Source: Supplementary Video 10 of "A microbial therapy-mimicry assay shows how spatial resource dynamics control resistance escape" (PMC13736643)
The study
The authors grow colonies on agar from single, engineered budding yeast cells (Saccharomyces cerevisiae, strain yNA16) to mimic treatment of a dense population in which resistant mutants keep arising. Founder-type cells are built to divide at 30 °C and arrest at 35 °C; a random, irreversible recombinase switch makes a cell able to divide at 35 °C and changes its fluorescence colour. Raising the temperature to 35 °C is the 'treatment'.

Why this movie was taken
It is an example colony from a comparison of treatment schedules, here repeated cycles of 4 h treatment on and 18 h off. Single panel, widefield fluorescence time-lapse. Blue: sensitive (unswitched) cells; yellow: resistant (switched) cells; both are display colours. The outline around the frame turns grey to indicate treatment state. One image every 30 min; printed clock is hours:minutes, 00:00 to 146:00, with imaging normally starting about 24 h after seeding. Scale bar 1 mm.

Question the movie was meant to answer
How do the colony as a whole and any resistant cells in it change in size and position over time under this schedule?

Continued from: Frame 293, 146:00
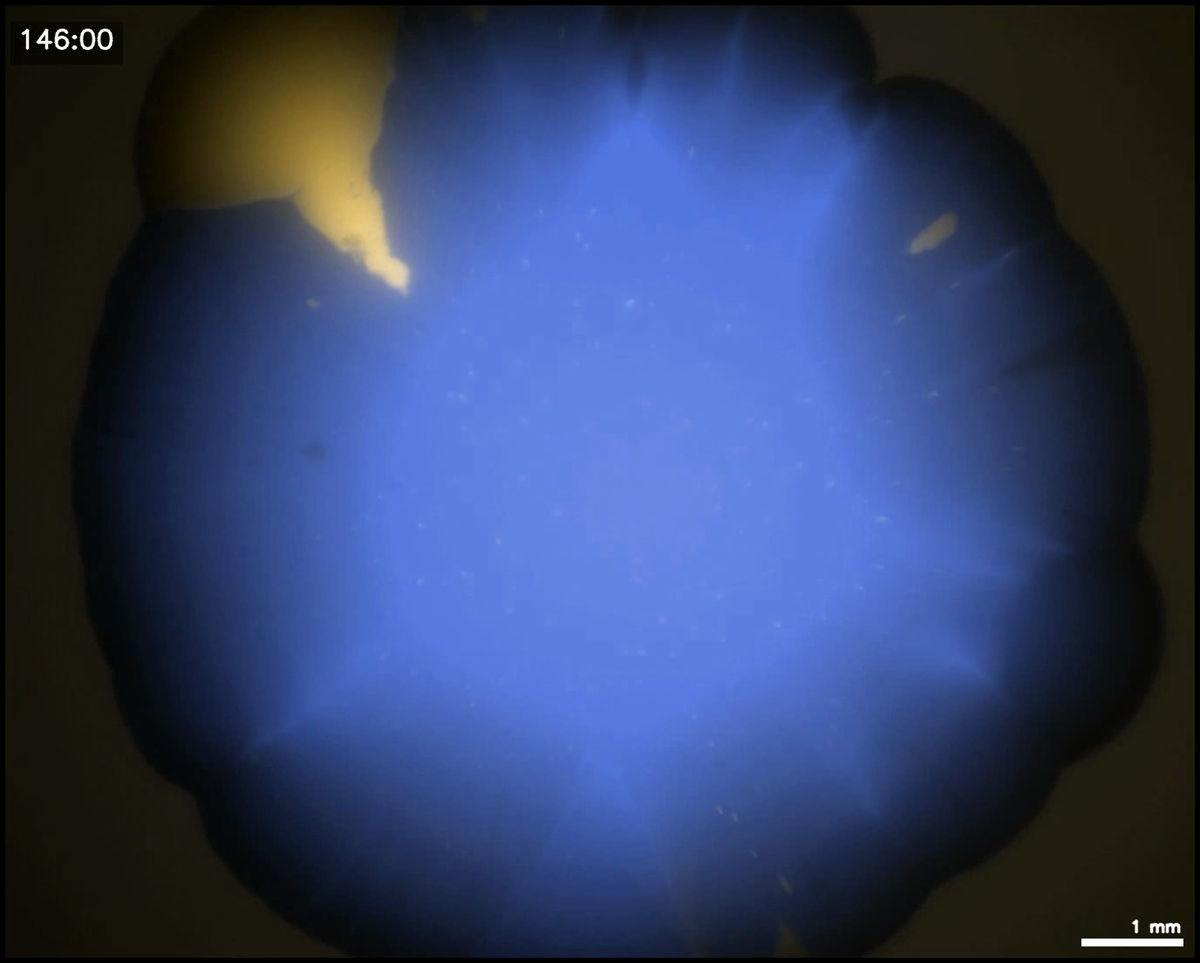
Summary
The colony widens mainly by division near its rim, so a yeast lineage's future depends on holding the edge as well as on resistance. Sensitive cells spread freely from 0.7 to 3.2 mm by 18:30. Six 4 h pulses followed, beginning near 18, 40, 62, 84, 106 and 128 h. The sensitive front kept advancing through each pulse and slowed afterwards to about 0.02 mm per hour, probably because cells use up existing division function before arresting. It recovered at least partly after the first five pulses, though not after the sixth before the movie ended.

Resistant clones became visible from about 50:00, during the second lag. One at the upper left reached the edge by 76:00, bulged ahead and became a lobe spanning about 1.4 mm at 106:00 and 2.5 mm at 128:00, and kept growing. Two lower-right clones and an upper-right one were left behind, the lower clone stayed narrow, and a late clone at the lower rim was still fanning out as it left view. Sensitive neighbours also diverged, forming lobes and notches. The colony ended nearly 10.6 mm across, mostly sensitive.

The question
The colony grows throughout, measuring 0.7 mm at 00:00, 6.2 at 63:00, 7.7 at 88:30, 9.7 at 128:00 and nearly 10.6 at 146:00. Repeated pulses slow it without visibly stopping it. Resistant cells follow different paths: the upper-left clone expands outward and sideways from a fixed rear. Its lead over the sensitive rim grew from almost nothing to 0.12, 0.42 and 0.66 mm over the third, fourth and fifth lags and hardly changed during the pulses (88:30, 110:30, 131:30), whereas the upper-right clone stays in place as the rim moves on.

The movie answers this clearly for overall size and the main clone until about 128:00, and partly thereafter, because both top and bottom edges leave the field. Trapped clones may be hidden beneath sensitive cells. An untreated colony from the same study was already 10.2 mm across at 84:00, against 7.4 here, advanced without lags, stayed nearly round and showed only small resistant specks left behind the rim. The schedule therefore probably causes both the slowing and the release of the clone, but these are single colonies.

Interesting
1. Sensitive cells slow from about the end of each pulse and stay slow for roughly ten hours. This could reflect slow turnover and rebuilding of the division function. In a continuously treated colony of the same study the front kept its speed for about 4 h and took roughly 14 h to stop, and the untreated colony shows no such lags, so nutrients alone do not explain them. I am sure of the lag, less of its molecular cause. Tagging the temperature-dependent factor and following it through single pulses would test it.

2. The right-flank knob outgrows its neighbours while carrying the sensitive reporter (128:00, 146:00), and gains mostly during the lags. It is probably a sensitive variant that arrests less or recovers faster; a faster-growing mutant is possible. I am fairly sure it is not a switched clone. Picking cells, measuring growth at both temperatures and sequencing the switch and genome would distinguish these.

3. Bright sensitive-reporter lineages keep their brightness as they grow, hold or gain ground in the early lags, lose it when neighbours grow fast, and taper into notches. They may carry a heritable change, such as altered reporter copy number or ploidy, that slows division, or divide slowly and so dilute reporter less. I am moderately sure they lose ground, unsure why. Flow cytometry, ploidy measurement and competition against dim cells at constant 30 °C would test this.

